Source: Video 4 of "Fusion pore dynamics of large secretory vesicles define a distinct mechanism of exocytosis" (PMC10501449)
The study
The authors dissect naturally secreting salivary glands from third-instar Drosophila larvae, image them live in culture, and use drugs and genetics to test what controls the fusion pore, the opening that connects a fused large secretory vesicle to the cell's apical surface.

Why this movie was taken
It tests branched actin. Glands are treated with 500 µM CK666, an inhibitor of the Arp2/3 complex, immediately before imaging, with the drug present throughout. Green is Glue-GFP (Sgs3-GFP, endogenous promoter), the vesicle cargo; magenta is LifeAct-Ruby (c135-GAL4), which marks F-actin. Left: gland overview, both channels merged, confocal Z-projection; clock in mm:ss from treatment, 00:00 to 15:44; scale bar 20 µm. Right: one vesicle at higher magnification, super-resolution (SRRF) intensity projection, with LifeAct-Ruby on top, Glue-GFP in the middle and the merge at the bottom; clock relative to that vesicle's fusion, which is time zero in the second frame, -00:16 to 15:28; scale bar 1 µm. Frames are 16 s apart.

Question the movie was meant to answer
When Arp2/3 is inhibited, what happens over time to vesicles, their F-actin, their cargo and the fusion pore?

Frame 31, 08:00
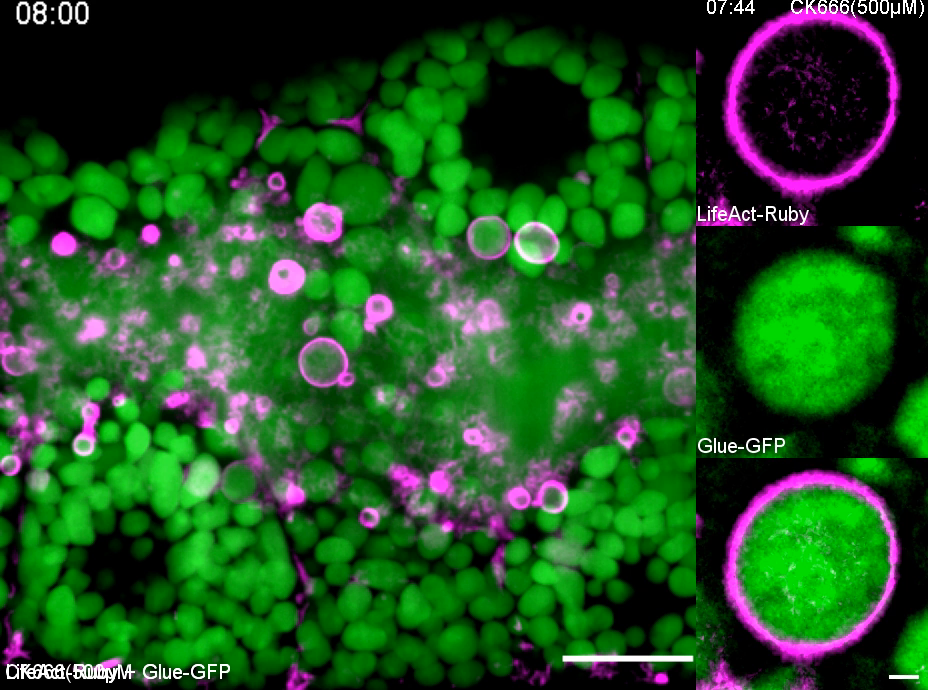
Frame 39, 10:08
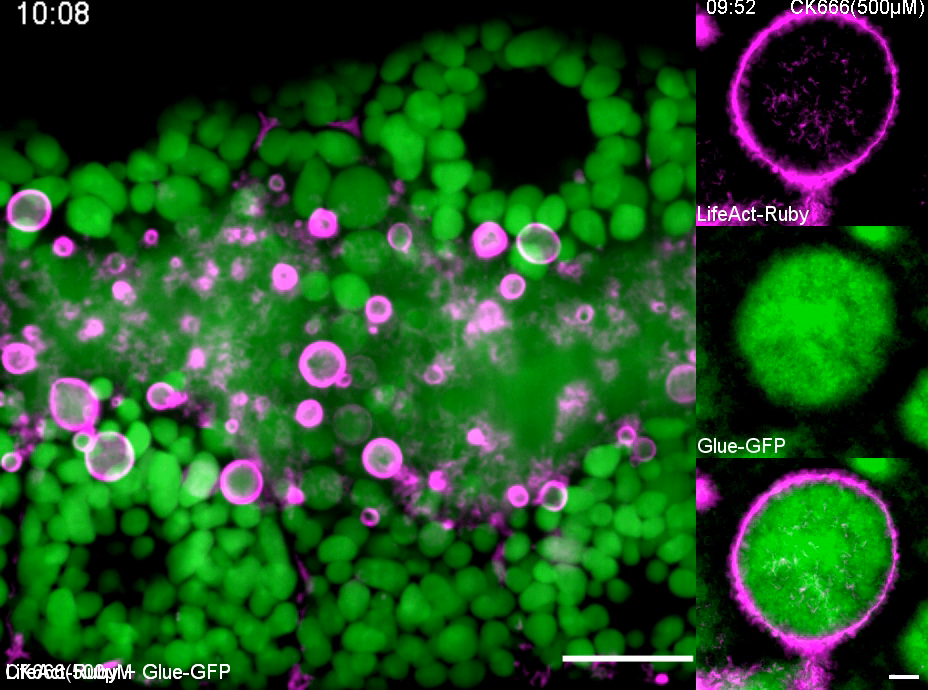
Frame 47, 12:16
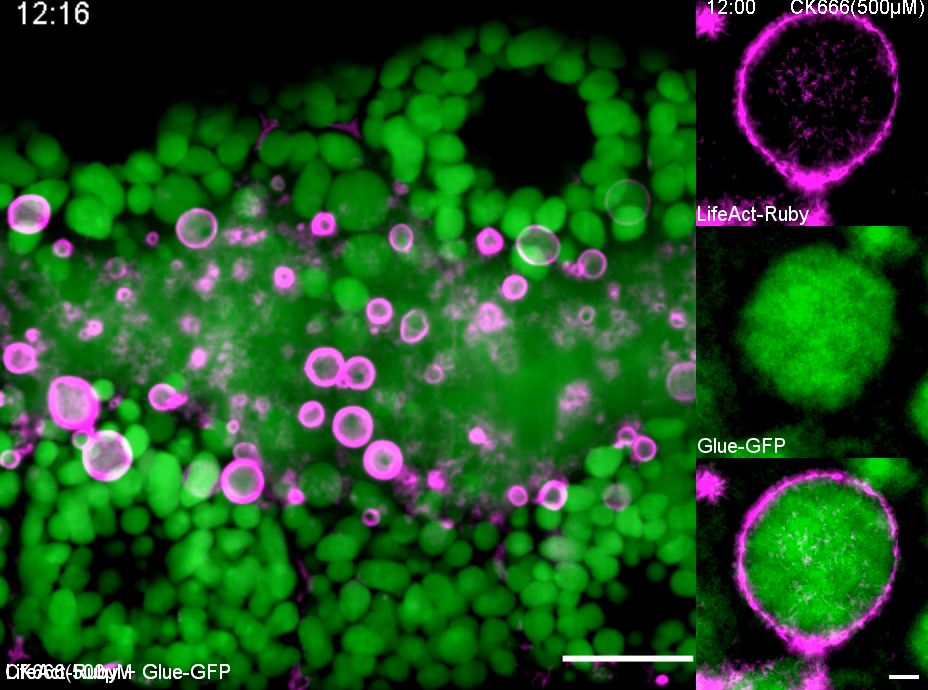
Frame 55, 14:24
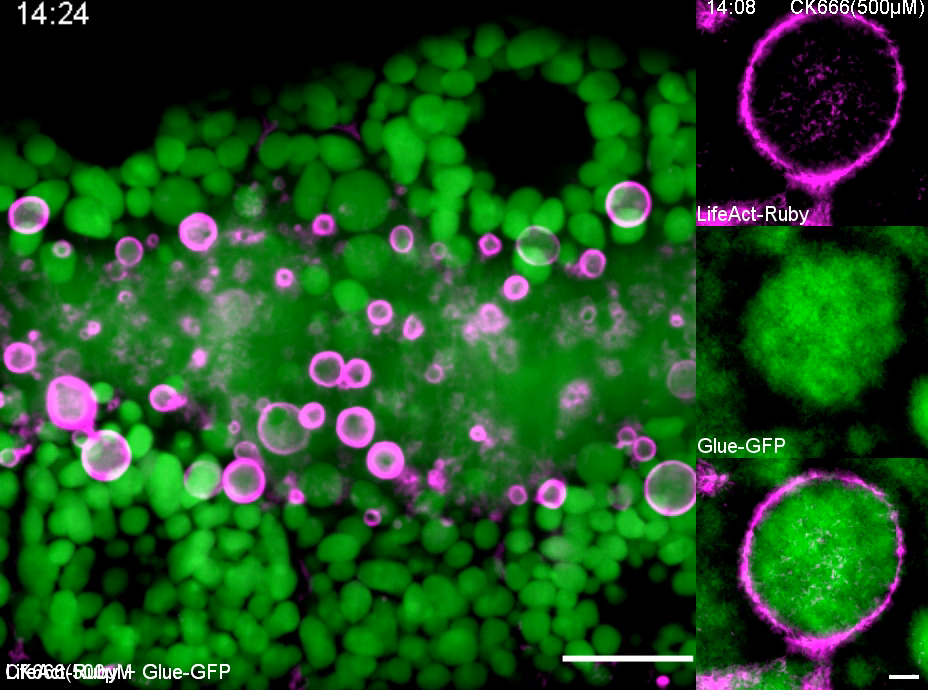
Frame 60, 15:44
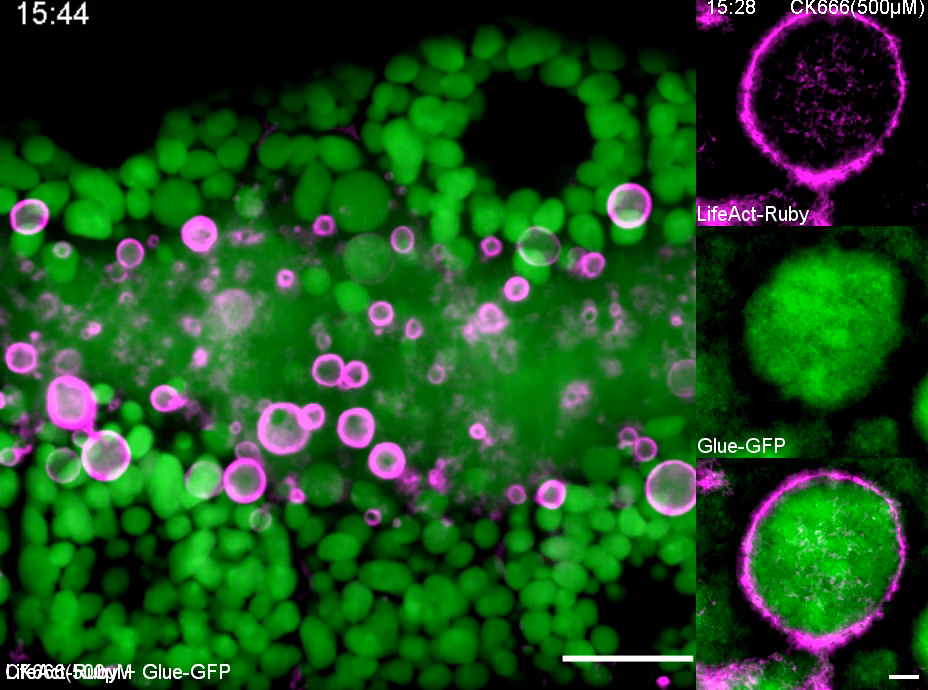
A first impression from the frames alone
Vesicles stand pale and enlarged for minutes, then build a full actin coat quickly. Seen: several round vesicles are paler and larger than their neighbours for minutes without LifeAct. Each then goes from a faint to a strong ring within about a minute and hardly shrinks (mid-gland at 07:28-08:00, beside the upper-right nucleus at 12:16-12:48, lower right at 13:20-13:52). The magnified vesicle has the same order: slight swelling and paling, only specks until about 4 min after fusion, then a whole shell within about a minute. Known from the background study: untreated coats begin 30-50 s after fusion. Inference: inhibiting Arp2/3 may lengthen a waiting step rather than slow filament growth. The trigger could be accumulation of an activator such as Rho1 or a lipid, membrane tension from swelling, or spread of apical membrane identity through a narrow pore.

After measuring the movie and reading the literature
Fused vesicles wait minutes before their actin coat
In one fly salivary gland treated with an Arp2/3 blocker, 4 of 29 coated secretory vesicles could be dated, and each brightened and swelled as if fusing, then stood 4 to 7 minutes before an actin shell appeared; no matched untreated gland was available to show that the drug caused the wait.

Two tests that this claim needs cannot be run from the files: an untreated or vehicle overview scored the same way, and a direct marker of fusion. The nearest control is partly against drug specificity, because one untreated vesicle also waits 4:00 for actin.

What is seen is nonetheless clear. Glue-GFP often brightens at fusion, in 8 of 12 rows of the other movies. Using that flash with swelling, I could date 4 of 29 coated vesicles. Three flash and swell 24-30%; their actin rings follow after 353, 359 and 258 s. The mid-gland vesicle named by the reader flashes in frame 2 and gains its ring near frame 28, about 417 s later. The upper-right and lower-right examples stand pale for minutes but cannot be dated. In the magnified vesicle, paling is dilution: diameter grows 7% while total GFP stays constant, and actin becomes visible after 3 min. It shows no flash at its marked fusion, so its time zero may be late.

The main rival is refusion. The untreated kiss-and-run vesicle swells a second time, by 5%, one frame before actin. Two of the four dated vesicles show no second swelling. The other two show 3% and 2%, and the magnified vesicle 1.9%. Refusion is therefore nearly as likely as a true lag.

Untreated crumpling vesicles coat within about 30-65 s. A ROCK-inhibited vesicle waits about 4:16, so waits are not unique to CK666.

The reader's inference is half right. A waiting step is seen, but growth is not spared: in 28 coats the 10-90% rise lengthens from a median of 36 s (6 early) to 67 s (22 later), and a fixed intensity rise also slows. Contraction of early vesicles partly confounds this.

I favour a narrow pore delaying the signal that starts formin-driven actin. The paper reports CK666 pores arrested at 0.5 µm, control actin starting at maximal pore diameter, and slow pores under ROCK inhibition. The cause and the trigger are untested here. Membrane tension fits less well, as swelling plateaus minutes before actin in two vesicles.

The source figures of this experiment, Fig. 2D-F, show coats and pores but no lag; Fig. S2 shows related waits. Tran 2015 found F-actin 29 s before Arp3, making delayed onset unexpected. Three earlier papers from this line of work were not read.

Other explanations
1. Kiss-and-run then refusion: the first fusion seals without actin and a second triggers the coat. FOR: V3 untreated does this, 154.7->162.4 px (+5%) one frame before LifeAct; the paper reports 42% kiss-and-run at 100 µM CK666; (152,224) grows 3%, mid-gland 2% and the magnified vesicle 1.9% near onset. AGAINST: no re-swelling in 2 of 4 vesicles; none reaches 5%. Refusion without swelling cannot be excluded. About 36%.

2. Ordinary heterogeneity or selection: only 4 of 29 coats are dated, quick early events are under-sampled (ring search starts after the first minute), and there is no vehicle control. About 15%.

3. Artefact of focus, Z-overlap or early gland drift. May explain the upper-right and lower-right examples and part of the swelling in the first 10 frames, but not a flash at f12 followed by +24% and 22 stable frames. About 5%.

4. Slow filament growth alone, below LifeAct detection. Growth is slower, but ring signal stays flat or falls until 1-2 frames before the rise. About 2%.

5. Membrane tension from swelling as trigger: disfavoured, since diameter plateaus minutes before actin in (489,238) and (381,458); untested directly.

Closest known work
PMC10501449 (source, opened in part) is nearest: same movie, and published waits without actin ending in a second fusion. Left as new: a lag of 258-417 s in 4 dated vesicles at 500 µM, no re-swelling in 2 of them, and slowing coat build-up.
PMC4686765 (Tran 2015, opened by keyword): same gland; pore formation and PIP2 redistribution precede actin, F-actin precedes Arp3 by 29±14 s, Arp2/3 knockdown blocks expulsion. It makes delayed first actin unexpected; the passages read report no lag in knockdown.
PMC10038153, PMC3707080, PMC4359923, PMC6700138: search openings only, not opened.
Rousso 2016, Segal 2018 and Kamalesh 2021 did not come up in search and were not read, so a prior measurement there is possible.

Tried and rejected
Maximum-gradient circle fits jumped onto the LifeAct ring because of crosstalk; replaced by corrected half-height edges. My impression that the mid-gland vesicle re-swells strongly as LifeAct appears shrank to 2% after correction. A first draft said no dated vesicle re-swells by more than about 2%; rechecking a check gives 3% for (152,224). First ring detection gave 628 hits, tightened to 29. Automated flash matching gave 10 pairs; only 4 are kept, as several would match by chance (estimate). Automatic diameters in V1, V2 and V5 fail after neck opening or merging and were used only for brightness at fusion. A fifth vesicle (241,482) was measured but showed no datable fusion. Ring rise is measured at fixed radius, so contracting early vesicles may look artificially fast.

